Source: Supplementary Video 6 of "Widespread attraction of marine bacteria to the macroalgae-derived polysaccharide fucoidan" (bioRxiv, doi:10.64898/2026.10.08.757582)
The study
The authors use microfluidic assays to test how motile marine bacteria behave and grow in the presence of fucoidan, a large sulfated polysaccharide released by brown macroalgae.

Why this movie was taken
It follows cell positions over time in a three-inlet gradient generator. Fucoidan in artificial seawater, bacteria and plain seawater flow side by side (4:1:4), with bacteria in the narrow central stream. Flow is then stopped and fucoidan diffuses across the channel. The strain is Pseudoalteromonas sp. ASV16. The video has no detailed caption; by its number it is probably the Laminaria hyperborea fucoidan series (1, 0.1 or 0.001 mg/mL), perhaps the lowest dose, but this is unsure. Each black dot is one bacterium located by phase contrast at 1 frame per second; there is no fluorescent marker. Single panel; clock in seconds, 0 to 225. Axes are in mm (labelled in the first frame). The Y axis increases downward in the first frame but upward in the last, and the axis limits also differ, so read positions with care. No label marks the fucoidan side; the methods call it the top inlet.

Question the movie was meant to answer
How does the distribution of bacteria across the channel change, if at all, after flow stops, and when?

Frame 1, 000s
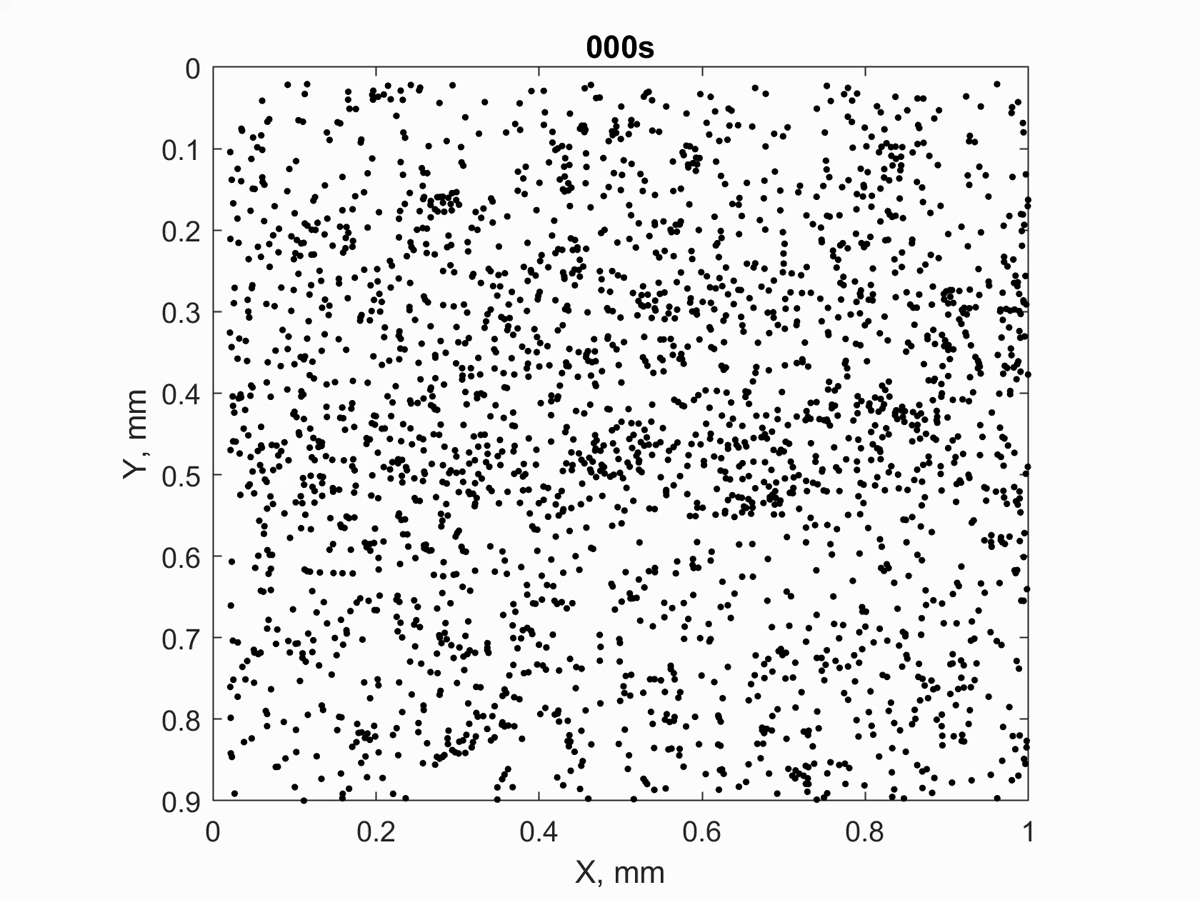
Pseudoalteromonas sp. ASV16 is a motile marine bacterium, and the experiment asks whether it redistributes as fucoidan spreads toward it. In related species, polar flagella drive swimming at tens of micrometres per second, and chemoreceptors bias reorientations so that cells drift up or down a chemical gradient. Fucoidan is a large polymer that diffuses slowly and is probably too big to cross the outer membrane easily, so cells might instead sense small fragments or co-released solutes. Once flow stops, the gradient should broaden from the fucoidan side across the cell stream toward plain seawater. Attraction would shift the population toward fucoidan and repulsion would shift it away, while unbiased swimming would only flatten the distribution.

At clock zero the bacteria already occupy the whole channel, with a modest, broad enrichment through the middle that is densest near mid-channel, and thinner populations on both flanks. The 4:1:4 flow should confine cells to about the central ninth, so many have probably swum out before or around flow stop, though attached cells or false detections could add to the flanks. Small local clumps may be stuck cells or aggregates. No strong accumulation toward either side is evident, and one frame cannot reveal motility.

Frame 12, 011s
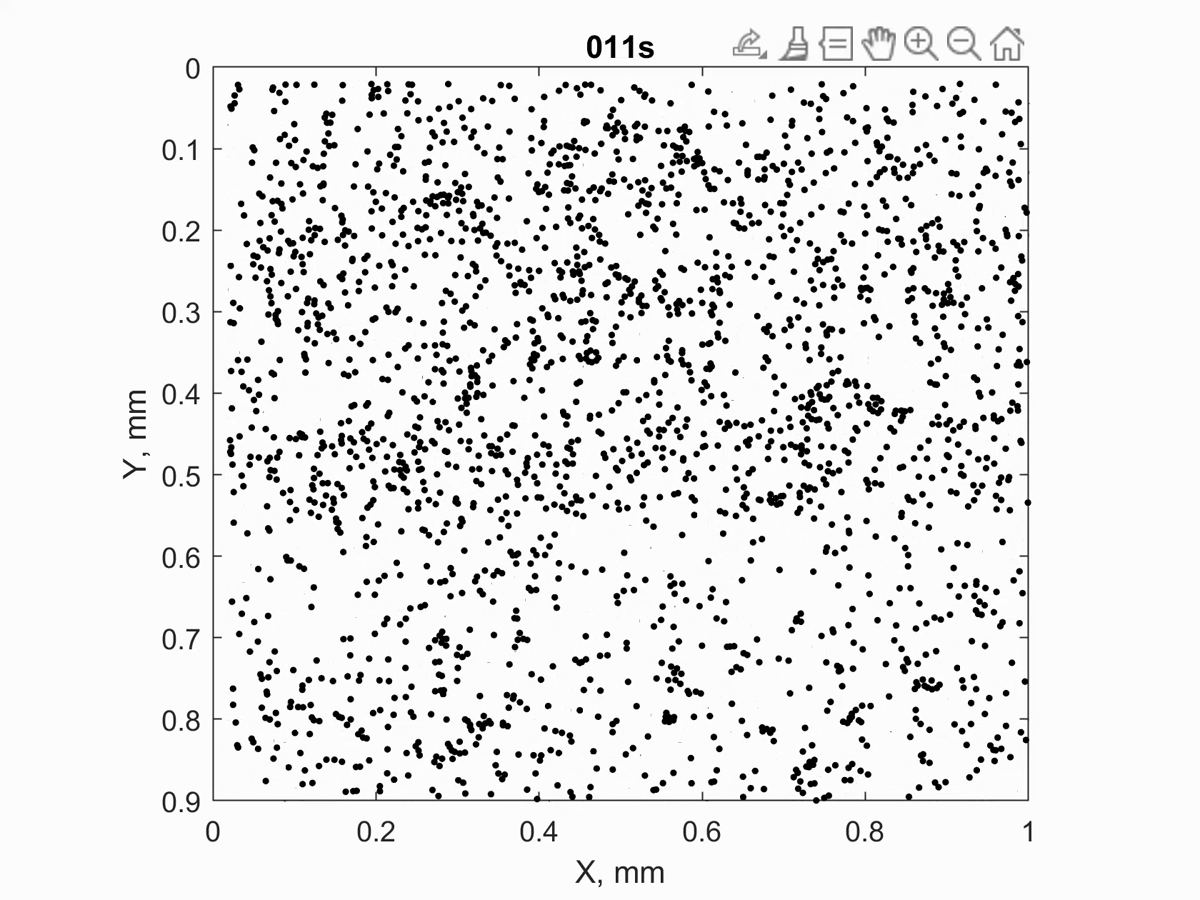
ASV16 cells are moving toward the low-Y side, which would be the fucoidan side if the plot keeps the inlet orientation. Over 11 s, cells below 0.15 mm increase by almost 40%, while the zone just beyond the central band, at 0.55 to 0.65 mm, loses about 20% and the farther high-Y flank about 10%. The crest of the low-Y population moves outward from about 0.3 to 0.26 mm, as expected of swimmers travelling together. The band at about 0.43 to 0.55 mm stays in place across the channel, though it loses a few percent.

Many band cells are instead carried together along the channel, at roughly 10 µm/s at first and about 4 µm/s by 11 s, so the flow is still dying away. That flow runs along the stream and so cannot by itself move cells across it. Directed swimming is therefore a likely cause of the shift, although a channel disturbance as flow stops is still possible. Fucoidan itself has probably diffused only tens of micrometres. Several small clusters stay at the same spots even while band cells drift past, so they are probably attached cells, fixed particles or false detections.

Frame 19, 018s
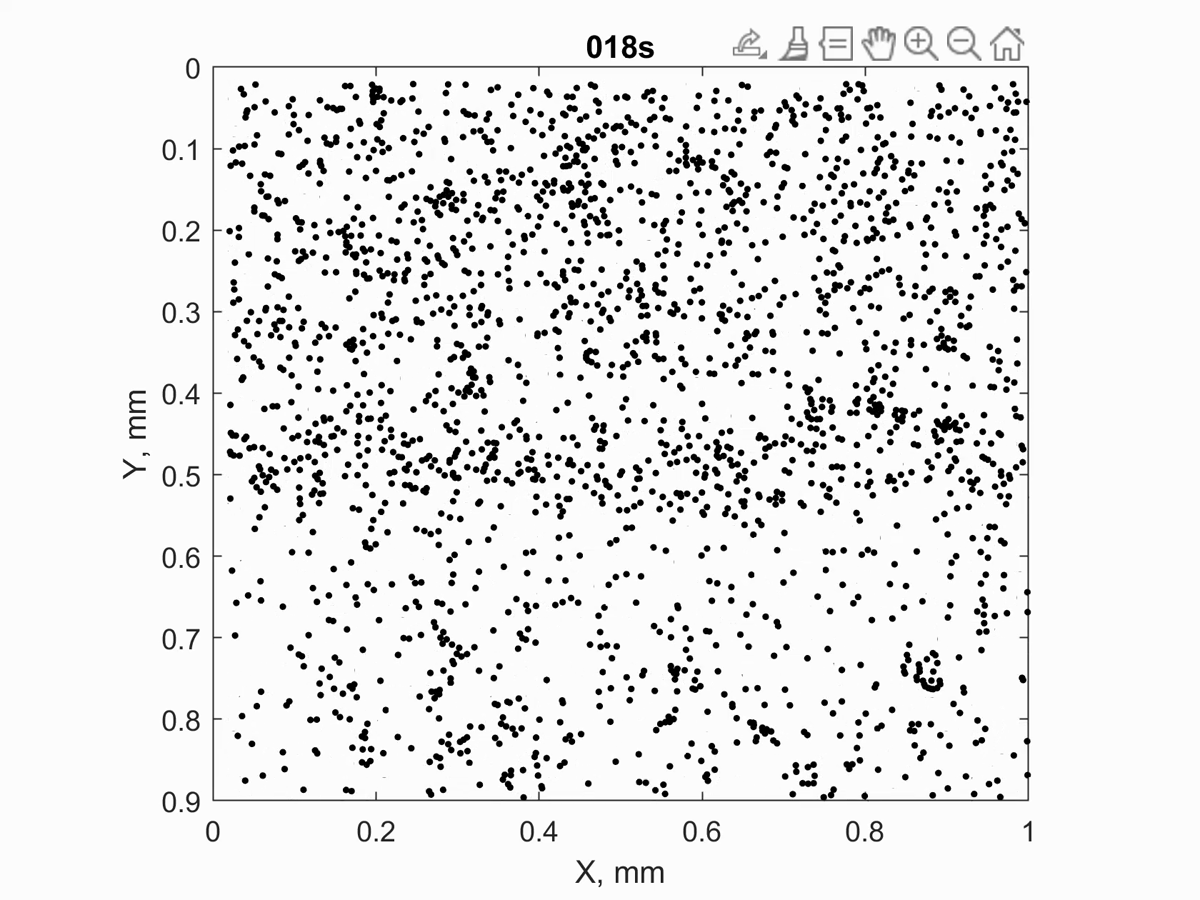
ASV16 cells keep shifting toward low Y, the presumed fucoidan side. Over these 7 s, cells below 0.15 mm rise by another 15%, about 60% above their number at 0 s, and the densest part of the low-Y population now lies near 0.14 mm instead of 0.26 mm. The high-Y flank loses about a tenth of its cells over the same time. The fall on one side together with a rise on the other suggests a biased drift across the channel, which random swimming would not give.

The mid-channel band stays at roughly 0.44 to 0.54 mm and becomes more distinct as cells leave the zone on its low-Y side. Once the fading flow along the channel, about 4 µm/s, is allowed for, around 40% of band cells reappear where they were one or two seconds before. They are therefore being carried without swimming. Non-motile cells deposited by the inlet stream would explain both the band's position and its width, close to the central ninth. Motile cells seem to be sorting themselves away from these passive ones.

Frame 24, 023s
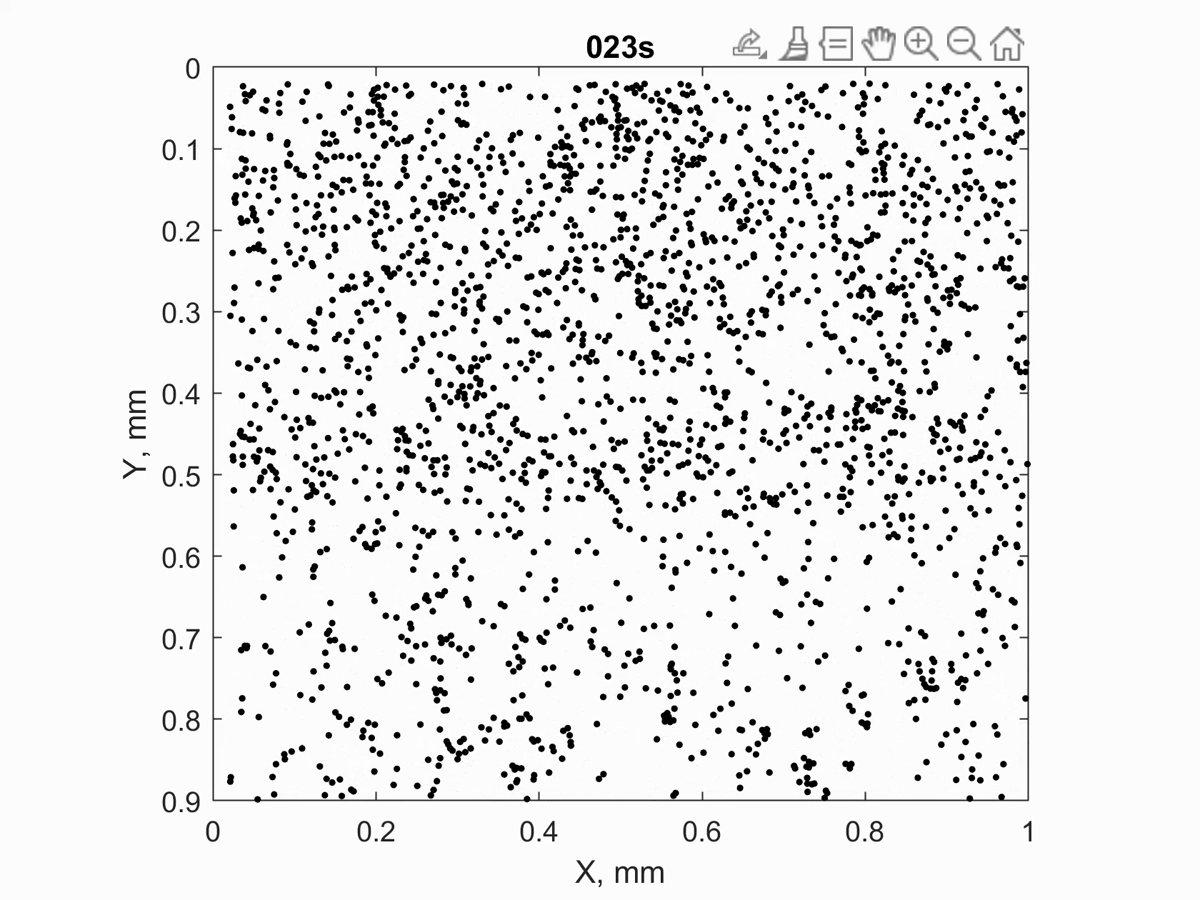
ASV16 swimmers are still gathering toward low Y, the presumed fucoidan side. Over these 5 s, cells below 0.15 mm increase by about 8% and the high-Y flank loses about 6%, continuing the trend since 0 s. The band at about 0.44 to 0.54 mm loses only some 4% of its cells, so its looser look at 23 s is mostly fluctuation and swimmers leaving it.

The cells being recruited therefore come from the whole channel, including the high-Y flank, more than from the band. The drift of band cells along the channel is coming to a halt, so residual flow is losing its place as an explanation for what happens next. Unbiased swimming should carry cells out both ways, whereas only one flank gains, which favours attraction.

Fucoidan, as a large polymer, has probably diffused only tens of micrometres. Cells responding several hundred micrometres from its edge would have to wander into the gradient first or sense something that spreads faster.

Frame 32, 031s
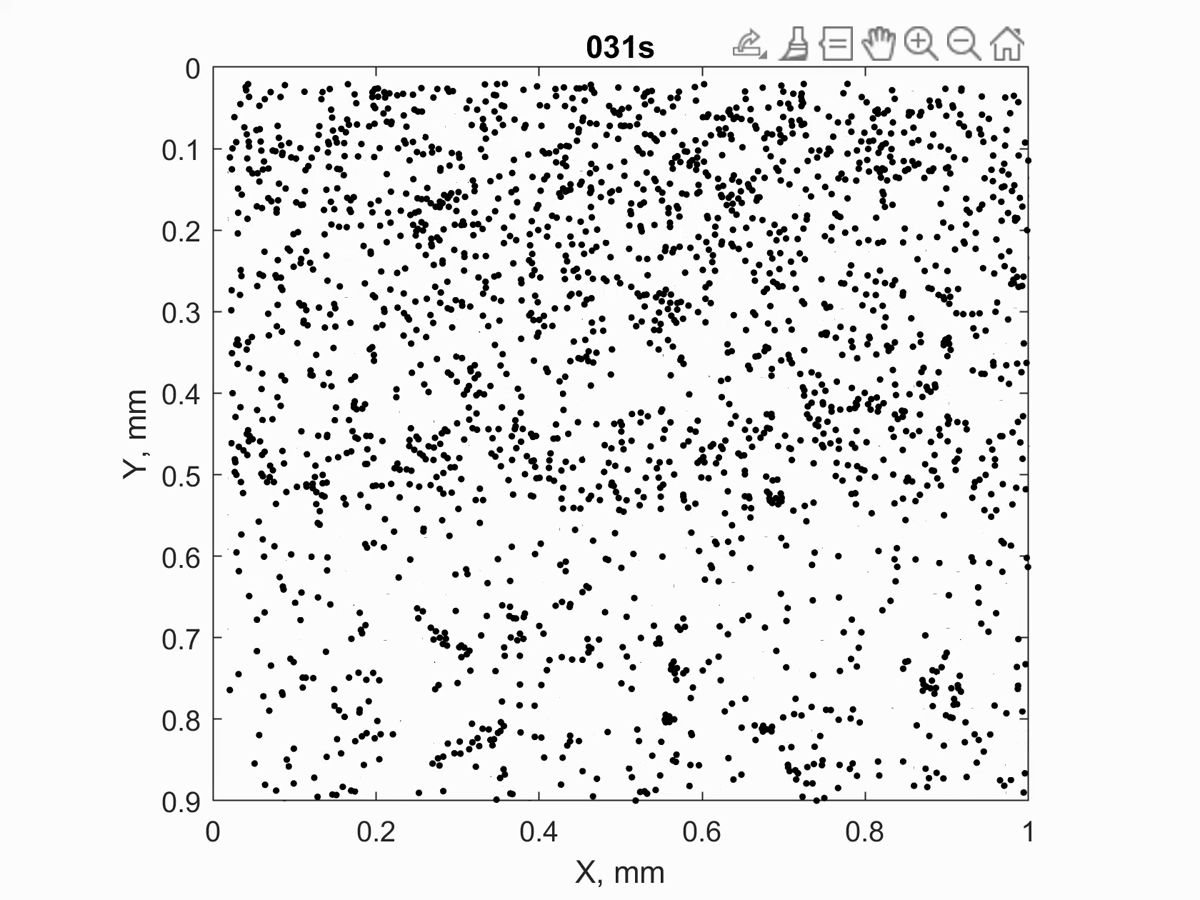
ASV16 cells continue to shift toward low Y, the presumed fucoidan side, but more slowly. Over these 8 s, cells below 0.15 mm increase by about 4%, the high-Y flank loses about 5%, and the zones on both sides of the central band thin by 10% or more. The band itself loses about 8%, as swimmers leave it, and remains distinct.

The band's high-Y edge, near 0.55 mm, stays abrupt. The flow along the channel has now almost stopped, yet many band cells are found at the same place from one second to the next, so the edge is best explained by non-motile cells that cannot spread. In a comparable stop-flow device, such cells form a persistent central band about as wide as the injected stream, and Pseudoalteromonas haloplanktis has a large non-motile fraction (PMC10365836).

The two populations therefore behave differently: passive cells mark where the stream lay, while swimmers have left it and are more numerous on the low-Y side. The relatively empty strip between them, at about 0.33 to 0.42 mm, is what remains as swimmers move on.

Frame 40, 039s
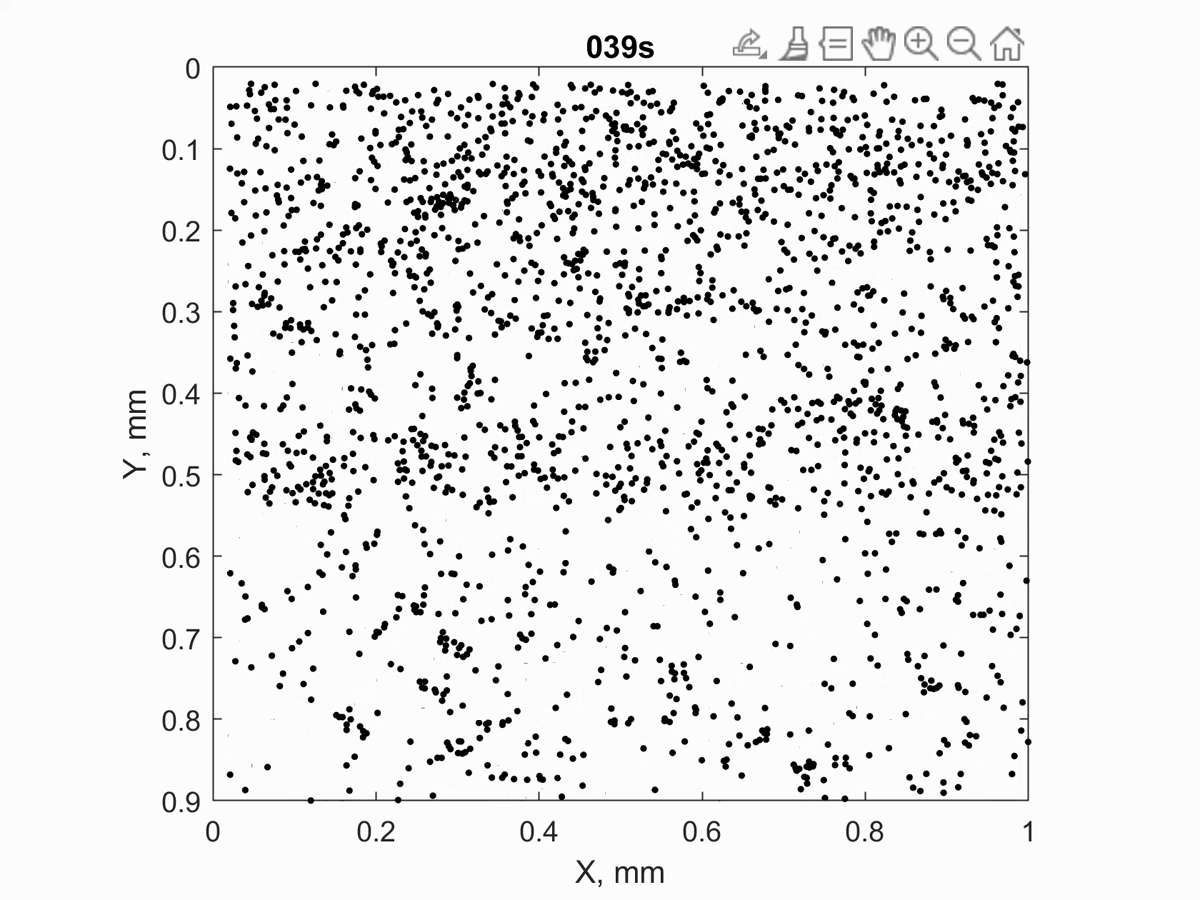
ASV16 swimmers have nearly finished gathering on the low-Y side, the presumed fucoidan side. Cells below 0.15 mm rise by another 5% over these 8 s and now stand at almost twice their number at 0 s, while those at 0.15 to 0.33 mm decrease slightly. The swimmers are thus concentrating toward the far low-Y flank, and the sparse zone at about 0.33 to 0.42 mm stays clear behind them. The high-Y half remains sparse and still loses cells slowly.

The band at about 0.43 to 0.55 mm consists largely of cells that are not swimming. About half of them, beyond what chance overlap would give, return within a few micrometres one second later, whereas few cells on either flank do so. Being unable to climb a gradient, these cells would stay behind however strong the attraction.

Patchy detection across the channel is an unlikely cause of the asymmetry, because cells were found readily in the high-Y half at 0 s. Attraction fits best, though the movie does not show what the cells sense.

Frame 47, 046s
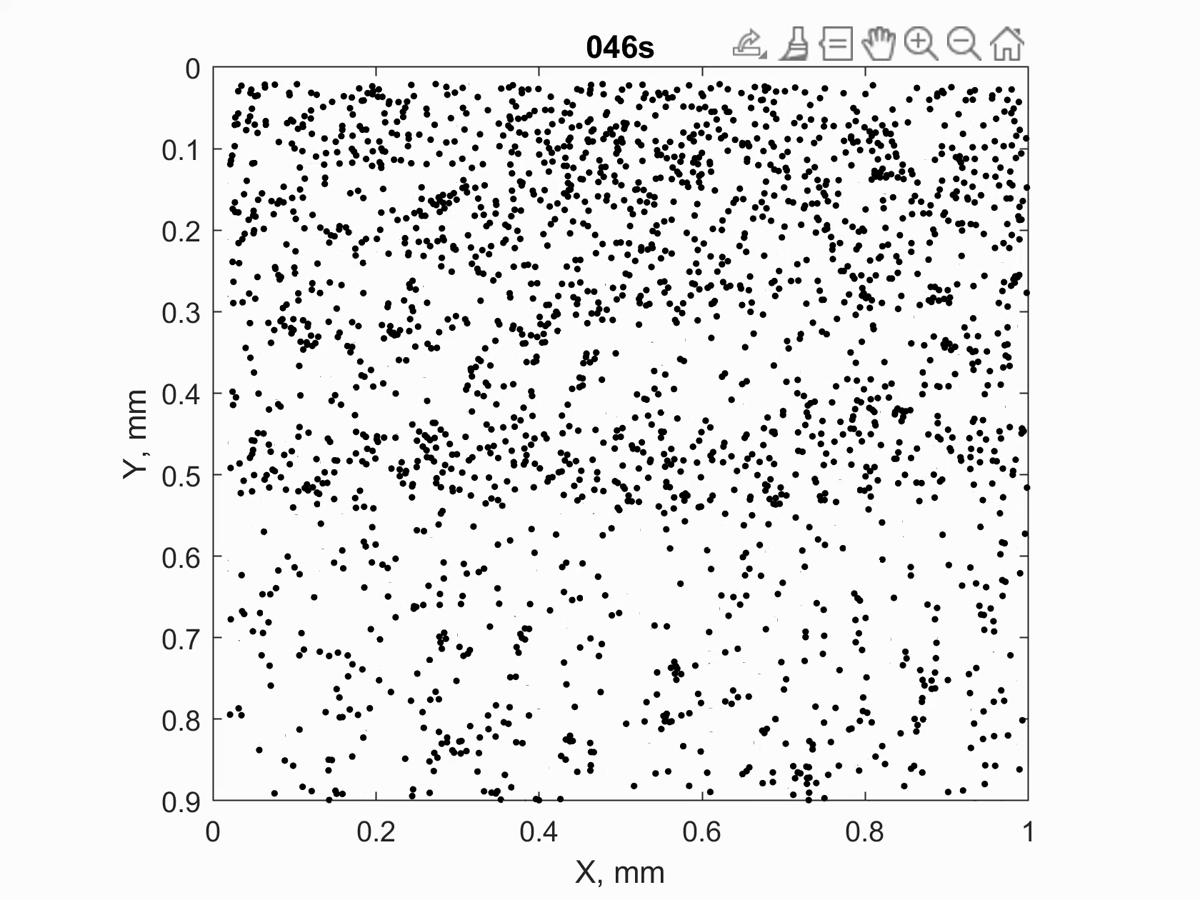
ASV16 cells below 0.15 mm, on the presumed fucoidan side, stop increasing over these 7 s and hold at nearly twice their number at 0 s. The high-Y half still loses about a tenth of its cells. The response has reached a plateau at its destination while stragglers keep leaving the far side, as expected if the swimmers farthest from the cue take longest to find it.

The sparse zone at about 0.33 to 0.42 mm and the band at about 0.43 to 0.54 mm both persist. Randomly swimming bacteria typically disperse 100 µm or more in this time, so swimmers alone would be filling a gap this narrow. About half of the band cells stay in place from second to second, so the band rarely feeds the gap, and the swimmers that cross it are held on the low-Y side by some bias.

Some recurring clusters form small rings, notably near 0.35 mm, at the same spot since the start. These are probably repeated detections around one attached aggregate or particle, so local clumps should not be read as chemotactic gathering.

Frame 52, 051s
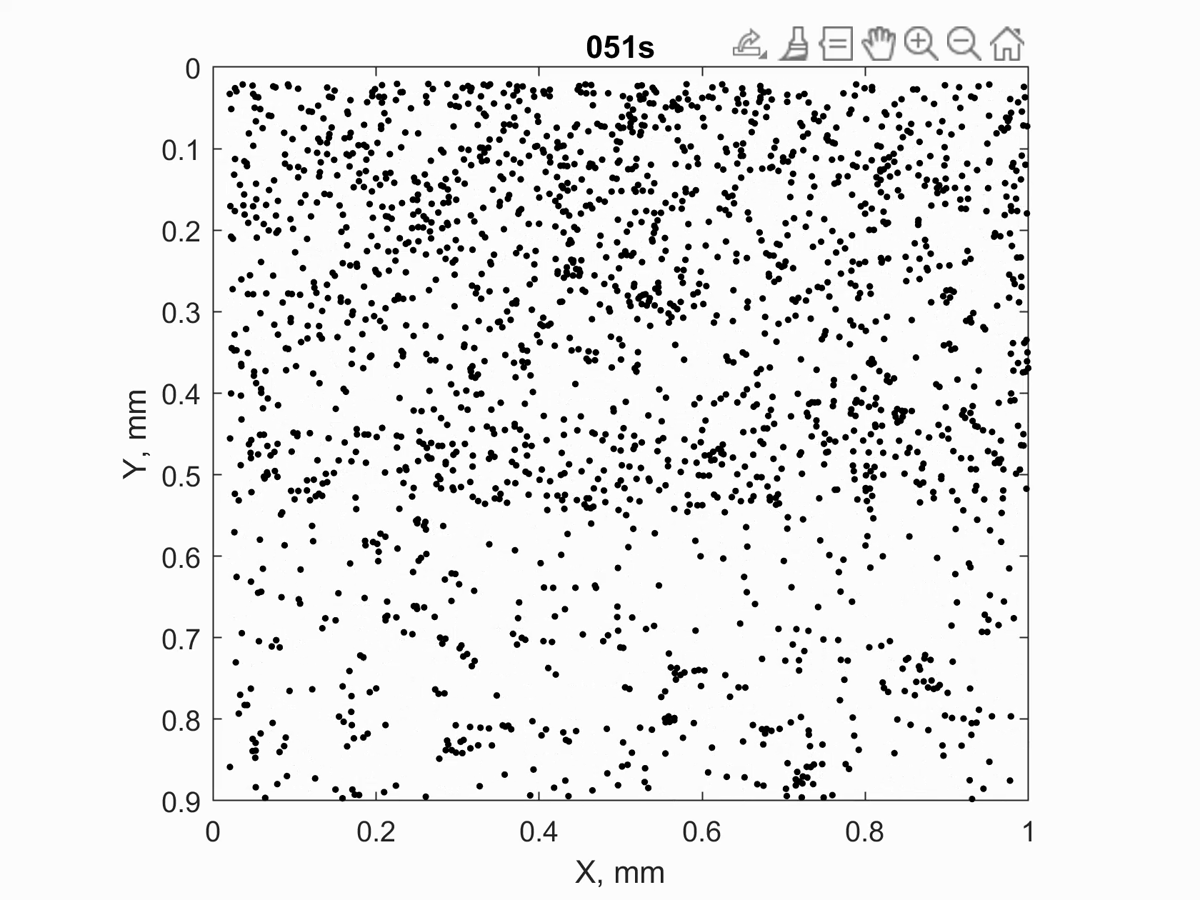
ASV16 cells show no clear net redistribution over these 5 s. The low-Y population, on the presumed fucoidan side, stays dense without piling up further, the high-Y half stays sparse, and the central band still ends sharply near 0.54 mm. The apparent loosening of the band at 51 s and filling of the gap on its low-Y side at 48 to 49 s are within second-to-second fluctuation.

Most positions within the low-Y population keep changing, as expected if these cells are swimming, while its overall distribution stays nearly constant. Most band positions, in contrast, change by only a few micrometres. That fits swimmers moving within a region where fucoidan is probably almost uniform, next to a strip of non-motile cells left by the inlet stream.

Loose groups in the low-Y population, near 0.16 and 0.28 mm, recur at spots that have been crowded since the start. They are probably attached cells or particles, like the fixed clusters in the high-Y half, and do not count as chemotactic accumulation.

